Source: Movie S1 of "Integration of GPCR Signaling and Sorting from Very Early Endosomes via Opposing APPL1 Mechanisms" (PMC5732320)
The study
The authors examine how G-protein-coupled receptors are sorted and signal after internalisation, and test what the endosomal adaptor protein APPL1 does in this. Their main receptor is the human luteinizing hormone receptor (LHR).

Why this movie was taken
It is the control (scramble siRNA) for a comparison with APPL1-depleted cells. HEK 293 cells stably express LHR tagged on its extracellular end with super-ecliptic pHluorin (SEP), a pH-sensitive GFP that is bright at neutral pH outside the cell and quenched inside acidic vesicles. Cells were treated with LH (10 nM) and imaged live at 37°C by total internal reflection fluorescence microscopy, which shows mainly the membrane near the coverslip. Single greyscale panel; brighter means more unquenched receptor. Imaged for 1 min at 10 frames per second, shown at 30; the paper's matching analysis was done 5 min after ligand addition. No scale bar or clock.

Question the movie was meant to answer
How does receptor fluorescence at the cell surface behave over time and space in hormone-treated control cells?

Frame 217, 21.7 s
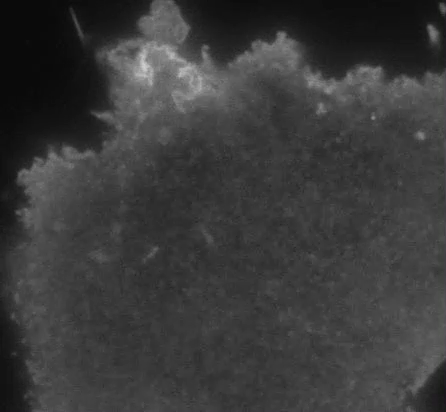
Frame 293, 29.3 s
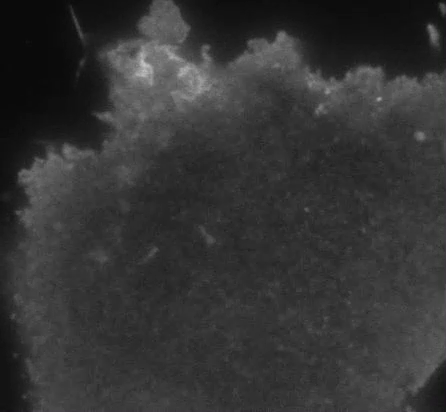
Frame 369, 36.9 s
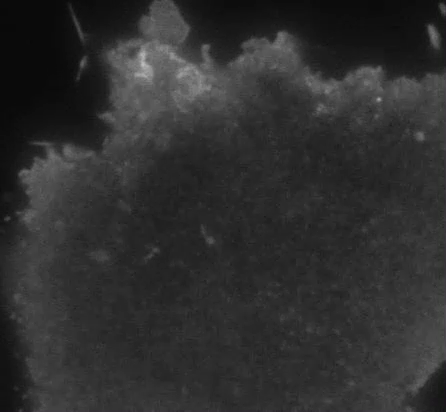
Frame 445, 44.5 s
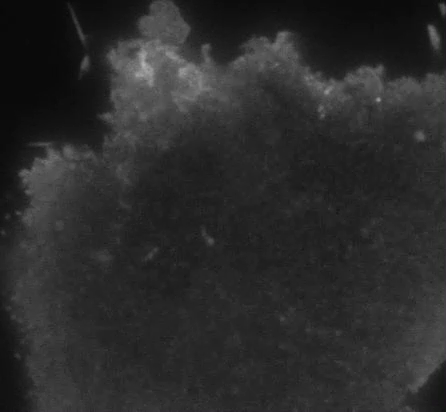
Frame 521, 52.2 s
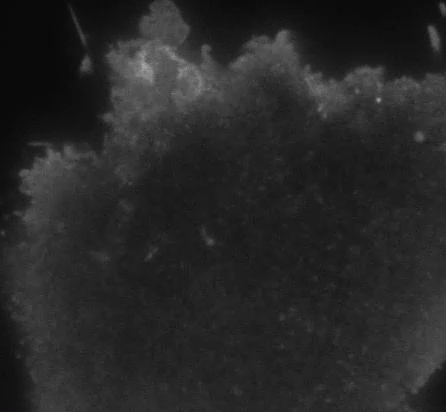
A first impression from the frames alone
LHR spots wait about 1 to 6 s at a fixed place before they burst. Seen (notes, full-rate frames): spots appear within tenths of a second, stay compact, then spread with a rise in total signal. Appearance and spread times are 19.7 to about 22.5 s, 21.8 to about 28.2 s, 28.7 to 29.5 s, 34.0 to 36.0 s, 47.5 to 49.3 s, 54.0 to 56.5 s and 54.3 to 55.2 s. The contact sheets show the 21.8 s spot in one place from 22.3 to 27.4 s. Known: full fusion of an acidic vesicle should brighten SEP and spread almost together. Inference: receptor vesicles that are already partly fluorescent dock, and a separate step lasting seconds limits release. If so, counting spot appearances as deliveries would mistime release and could also count visits that never fuse. APPL1 could act on docking, on the wait, or on release, which event frequency alone cannot separate.

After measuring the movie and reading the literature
Receptor spots pause for seconds before spreading
In one hormone-treated cell, seven of seven named spots of recycling receptor switched on within about 0.2 seconds, stayed still and compact for 0.7 to 6.3 seconds, and only then grew brighter in total and spread into the cell surface.

The tests that would settle the mechanism, an acid pulse during the wait and a pH-insensitive second tag, cannot be run on these files. What can be tested is whether the two steps exist.

They do, in one cell. All seven named spots are present. In the six measured in full, light rises to a plateau in one or two 0.1 s frames (E4 a little slower), the spot drifts less than 0.7 pixel and stays small, and after 0.9 to 6.3 s it spreads from the same centre. Summed signal then rises about 1.7 to 3.5 times after allowing for chance rises, which at random positions seldom reach that size (0 to 2.9%). The seventh waits about 0.7 s. In the cell interior, sudden-on then spreading events lasting at least 1 s number 16 of 25 forward and 2 of 27 with time reversed. Compression keyframes touch two timings only.

The interpretation holds in part. A separate release step, seconds after appearance, is seen. That the waiting object is a closed, docked, partly lit vesicle is not. Such a vesicle should usually fade in or wander, and SEP is normally too dim to report docking. I favour appearance as pore opening and the wait as a fused vesicle not yet dilated. Membrane flattening toward the glass could supply the later rise. Against this, relief of residual quenching would give the same rise, and two of six plateaus sag, as a reclosing pore might. If I am right, counting appearances still counts fusions but times the pore, not delivery.

In the one APPL1-depleted cell I found one example by eye, which the automatic rule did not pass, and no excess over reversed time (2 against 5). This is not blindness: pasted control events were recovered 64 of 70 times. It agrees with the paper's fall in event number and says nothing about the length of the wait.

The paper counts puffs and gives a mean duration of 1.46 s. Its own example, Fig S2A, stays compact for about 0.9 s, then broadens and vanishes, without comment. The same sequence is described in developing neurons as delayed full-vesicle fusion, and seconds-long retention of SEP-tagged receptors is known in neurons. What remains new is the cargo, the cell line and the longest waits, from seven events. How many fusions wait, and how many spots never release, could not be measured.

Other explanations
1. Closed, partly fluorescent vesicle docks, waits, then fuses, the first reader's reading (about 18%). For: total signal rises at spread; the E4 onset is slower. Against: arrival would have to finish in 0.1-0.2 s with no sideways movement; SEP usually does not report docking. Vertical arrival is not excluded.
2. Pore opens, recloses or flickers, then reopens (about 12%). For: SEP-receptor persistent events in neurons are explained so, and blocking reacidification there gives plateau then fast decay; sag in E1 and E5. Against: 4 of 6 plateaus hold at 0.91 or above.
3. Two different objects at one site (about 2%). Against: centroid shift under 0.8 px in 6 of 6.
4. Compression, bleaching or detection artefact (about 3%). Against: 16 versus 2 time-reversal difference, timings mostly off keyframes.

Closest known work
Nearest: PMC7427632 (opened; Urbina and Gupton review): plateau after pore opening, then full-vesicle fusion (FVFd) or kiss-and-run (KNRd). Same sequence; differs in cargo (VAMP2-pHluorin) and cell (developing neurons).
PMC4217495 (opened): SEP-tagged B2AR, GluR1 and TfR stay clustered at the insertion site for a variable time; plateau then fast decay with bafilomycin. Differs: neurons, explained as kiss-and-run; control events decay slowly.
PMC5525284 (opened): TfR-pHluorin in M10 cells, release rate separate from diffusion. Differs: exponential release, no defined wait.
PMC8083903 (opened): VAMP2-pHluorin in insulin cells, pore opening, slow rise from collapse, plateau, dilation. Differs: secretory granules.
PMC8440521 (opened): tethering sets full fusion or kiss-and-run of TfR-pHluorin vesicles. Differs: long tethering precedes fusion.
PMC7930027 (opened): SEP too dim to see docking.
PMC3924264 (opened): LHR endosomes; no SEP fusion kinetics in the passages read.
Jullie 2014 (PMC6705249), cited by the source, is not in the open collection, so it was not read.
Left as new: LHR in HEK 293 cells with waits up to 6.3 s, 7 events in one cell.

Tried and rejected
Unfiltered sustained-step counts do not separate forward from reversed time (204 vs 198 control), nor do short-lived steps alone (42 vs 39): most are membrane texture. A search for bursts without a wait was swamped (1,758 candidates), so the fraction of fusions that wait is unknown; frame 514 y315 x83 and frame 88 y224 x123 look as if they lack a clear compact stage. Spots that vanish without a visible burst are common in the automatic list (22 of 42) but cannot be told from weak spreads or noise. A first burst rule admitted ruffle edges with 12-37 s lifetimes and was restricted. Injection used bright chosen events, so it overstates sensitivity to dim ones. Literature searches: checks.

